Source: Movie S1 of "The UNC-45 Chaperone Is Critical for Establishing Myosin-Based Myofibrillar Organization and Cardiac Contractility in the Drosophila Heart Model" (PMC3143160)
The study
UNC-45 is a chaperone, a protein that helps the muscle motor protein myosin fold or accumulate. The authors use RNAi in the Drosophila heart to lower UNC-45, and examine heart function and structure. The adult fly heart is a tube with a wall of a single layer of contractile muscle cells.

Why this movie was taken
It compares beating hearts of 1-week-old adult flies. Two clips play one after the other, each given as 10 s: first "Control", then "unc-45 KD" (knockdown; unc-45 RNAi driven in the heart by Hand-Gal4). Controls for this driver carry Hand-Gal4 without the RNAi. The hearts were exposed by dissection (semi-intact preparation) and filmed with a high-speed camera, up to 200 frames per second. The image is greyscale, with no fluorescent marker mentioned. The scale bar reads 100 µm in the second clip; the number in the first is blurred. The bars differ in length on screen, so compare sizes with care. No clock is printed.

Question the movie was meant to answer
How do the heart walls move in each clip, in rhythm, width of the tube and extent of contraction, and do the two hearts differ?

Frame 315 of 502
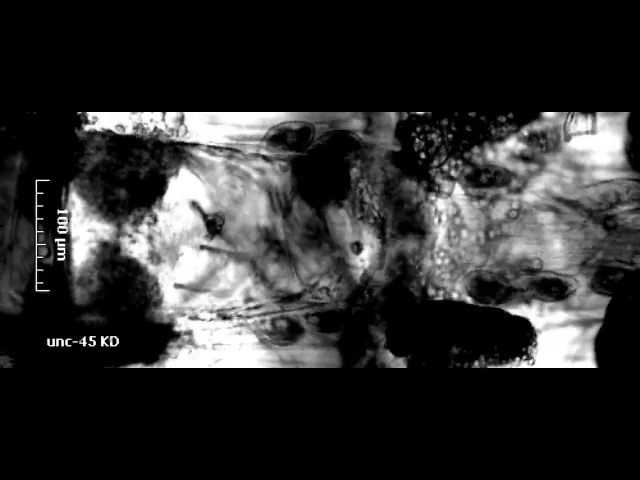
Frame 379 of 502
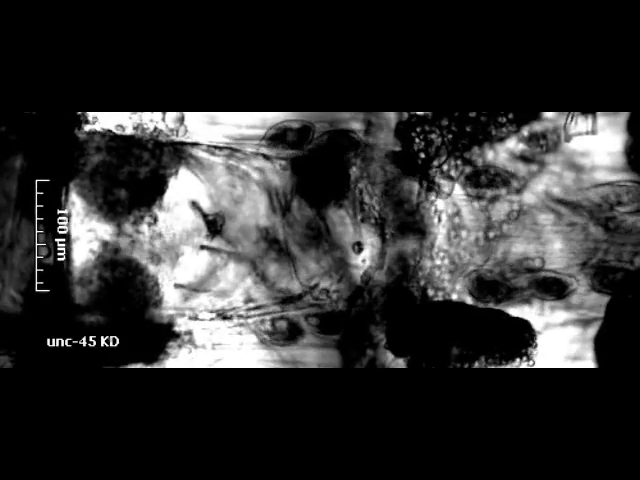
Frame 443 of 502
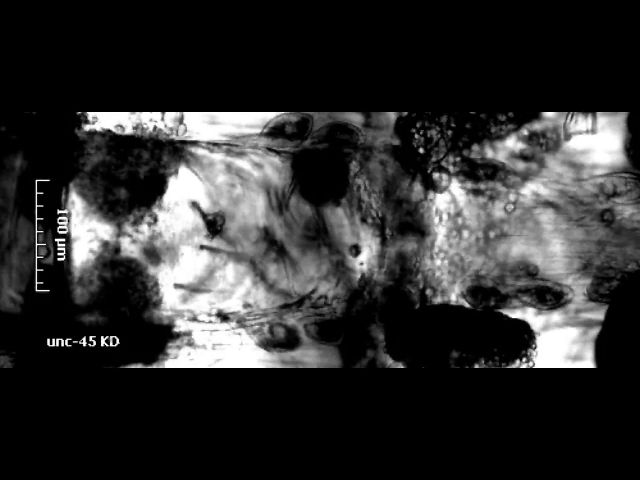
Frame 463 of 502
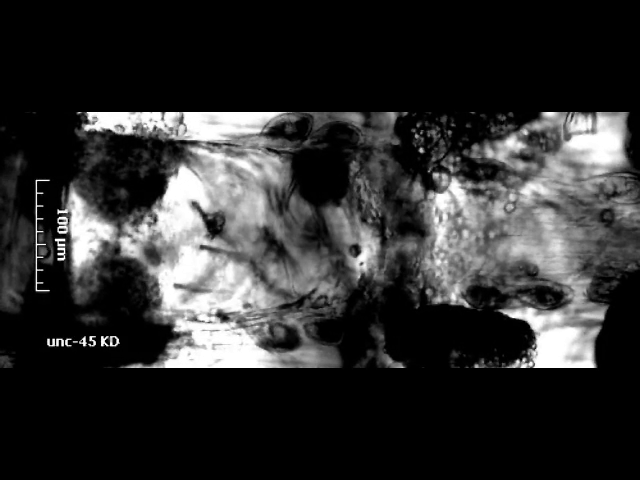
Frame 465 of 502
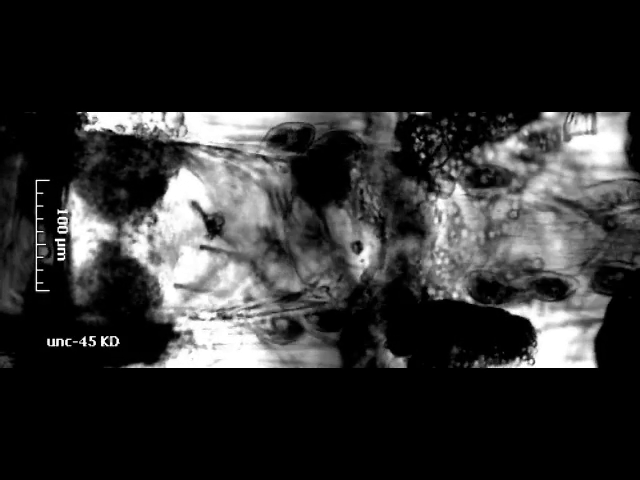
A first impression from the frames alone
Weak heart holds contraction for 0.6 to 0.8 s, yet can also release within about 0.1 s. The segment stays drawn in almost continuously to about 330 and again from 466 to 484, three to four times longer than a control contraction. Most of the widening is nevertheless done within about 0.04 s at 492, and the contraction around 491 is brief. Inference: the slowness lies in how long or how often the cells are activated, and not in crossbridge detachment. Lack of myosin would by itself predict weak beats but not long ones, so calcium handling or excitability may be altered secondarily.

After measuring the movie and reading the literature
Weak fly heart clenches long, releases quickly
In one fly heart short of the myosin helper UNC-45, both bursts of beating open with a clench of about 0.6 to 0.9 s, yet within the bursts the walls let go about as fast, for their small excursion, as in a normal heart, which fits rapid repeated activation better than muscle that cannot let go, though activation was not recorded.

The test that would decide the cause, voltage or calcium recorded with wall motion, cannot be run on these movies. What follows is wall motion only.

The observation is real. The control heart makes 15 short contractions, each about 0.16 s wide at half height. The unc-45 knockdown heart lies still for over 2.5 s, contracts in a burst from frame 314 to about 379, stops for about 3.3 s, and starts again at 464. Both bursts (2 of 2) open with a hold, frames 316-330 and 465-486, of 0.60 and 0.88 s, five to seven times the control figure.

Release within the bursts is not slow. In the left segment the eight largest one-frame falls remove 52-71% of the narrowing, against at most 49% in the control. At 492 narrowing drops from 20.5 to 4.9 px. But several measurements bar 'faster than control': in the right segment only 3 of 8 falls exceed the control, two-frame steps are alike in the two hearts, and in Movie S4 the knockdown falls are smaller than its control's (0.68 against 0.77). Only 1 of 2 holds ends directly in a large fast fall, and a small tail follows the burst. 'About as fast, for its excursion' is as far as it goes.

The first hold is rippled and breaks into troughs 0.08-0.4 s apart, which suggests rapid activation that fuses. The second is almost smooth, which allows one long activation. Slow crossbridge detachment is less likely but passive recoil could hide a modest change.

Repeats are mixed. Bursts occur in 2 of 4 adult knockdown clips. Movie S4 has three, absent in its control and rescue, though with shorter steady holds. The S3 'before metamorphosis' heart, with another driver, makes 24 weak, short, regular beats, confirmed as contractions by wall tracking.

The source paper has the main fact. Fig 1B plots the same preparation, captioned 'prolonged beating and episodes of fibrillation', and Fig 2A gives systole near 1.0 s in 28 flies. Myosin knockdown also lengthens systole (Fig 4B), so long beats do follow myosin loss, directly or secondarily. Fig 3 and the supplementary figures were not opened.

In potassium-channel mutant fly hearts, action-potential bursts match wall movements one to one (PMC5459509). The mechanism proposed here is thus of a known kind. What is left is a modest, untested point: part of the published long systole may be fused activation with release preserved.

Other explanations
1. ONE LONG ACTIVATION PER HOLD (long action potential or calcium transient): about 25%. For: 1 of 2 holds is smooth with a slow sag (24.7 to 23.1 px by 483). Against: the other hold is rippled and grades into beats. It keeps the reader's broad idea that the cause lies in activation.
2. SLOW CROSSBRIDGE DETACHMENT or stiff myofibrils: about 10% as main cause. For: K146N myosin prolongs binding (PMC6141233, abstract only); slow tail after the burst; S4 release slightly smaller per step than control; hold 1 does not end in a full fast release. Against: the 8 largest left-segment falls in S1 remove 52-71% of narrowing in one frame. Passive elastic recoil over a small excursion could mask a modest slowing, so it is not excluded.
3. STRETCH-DRIVEN EXCITABILITY secondary to dilation: possible upstream cause, untested. Piezo-knockout hearts under stress show diastolic arrest or long diastoles (PMC9515499), resembling the pauses and not the holds.
4. ARTEFACT (splice, frozen frames, focus, tracking): under 3%. Dissection damage to this heart is not excluded by the movie alone; the S4 repeat and Fig 2A (n=28) limit it.
5. ALIASING: ripple faster than about 12 Hz could be missed in the smooth hold; a full release lasting several frames could not.

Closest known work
PMC3143160 (source, opened): same heart, holds plotted, long systole and fibrillation reported; no analysis of release or mechanism.
PMC5459509 (sei/hERG and KCNQ fly hearts; nearest other paper, opened in passages; its Fig 5 not seen): same type of preparation; action-potential bursts match wall movements 1:1 and underlie fibrillatory contractions. Differs: channel mutants, no myosin loss. What is left as new: only the comparison of hold and release in a myosin-chaperone knockdown, and the untested idea that its long systole is fused activation.
PMC9515499 (Piezo, opened in passages): stress-induced arrest via calcium handling; pauses, not holds.
PMC6141233 (K146N myosin, abstract only): prolonged crossbridge binding, the rival.
The 2007 KCNQ fly heart paper was not found.

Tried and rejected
Duplicate or spliced frames: rejected; the only large jump is the clip change. Template tracking of the right upper wall: dropped, it jumps between features. Sign of the principal component in S3 'before': both walls move inward at its peaks, so these are contractions. 'Release faster than control': rejected as a general claim, since the S4 and two-frame comparisons do not show it. 'Holds follow every long rest': 2 of 2 in S1, not seen at that length in S4's 3 bursts, dropped.

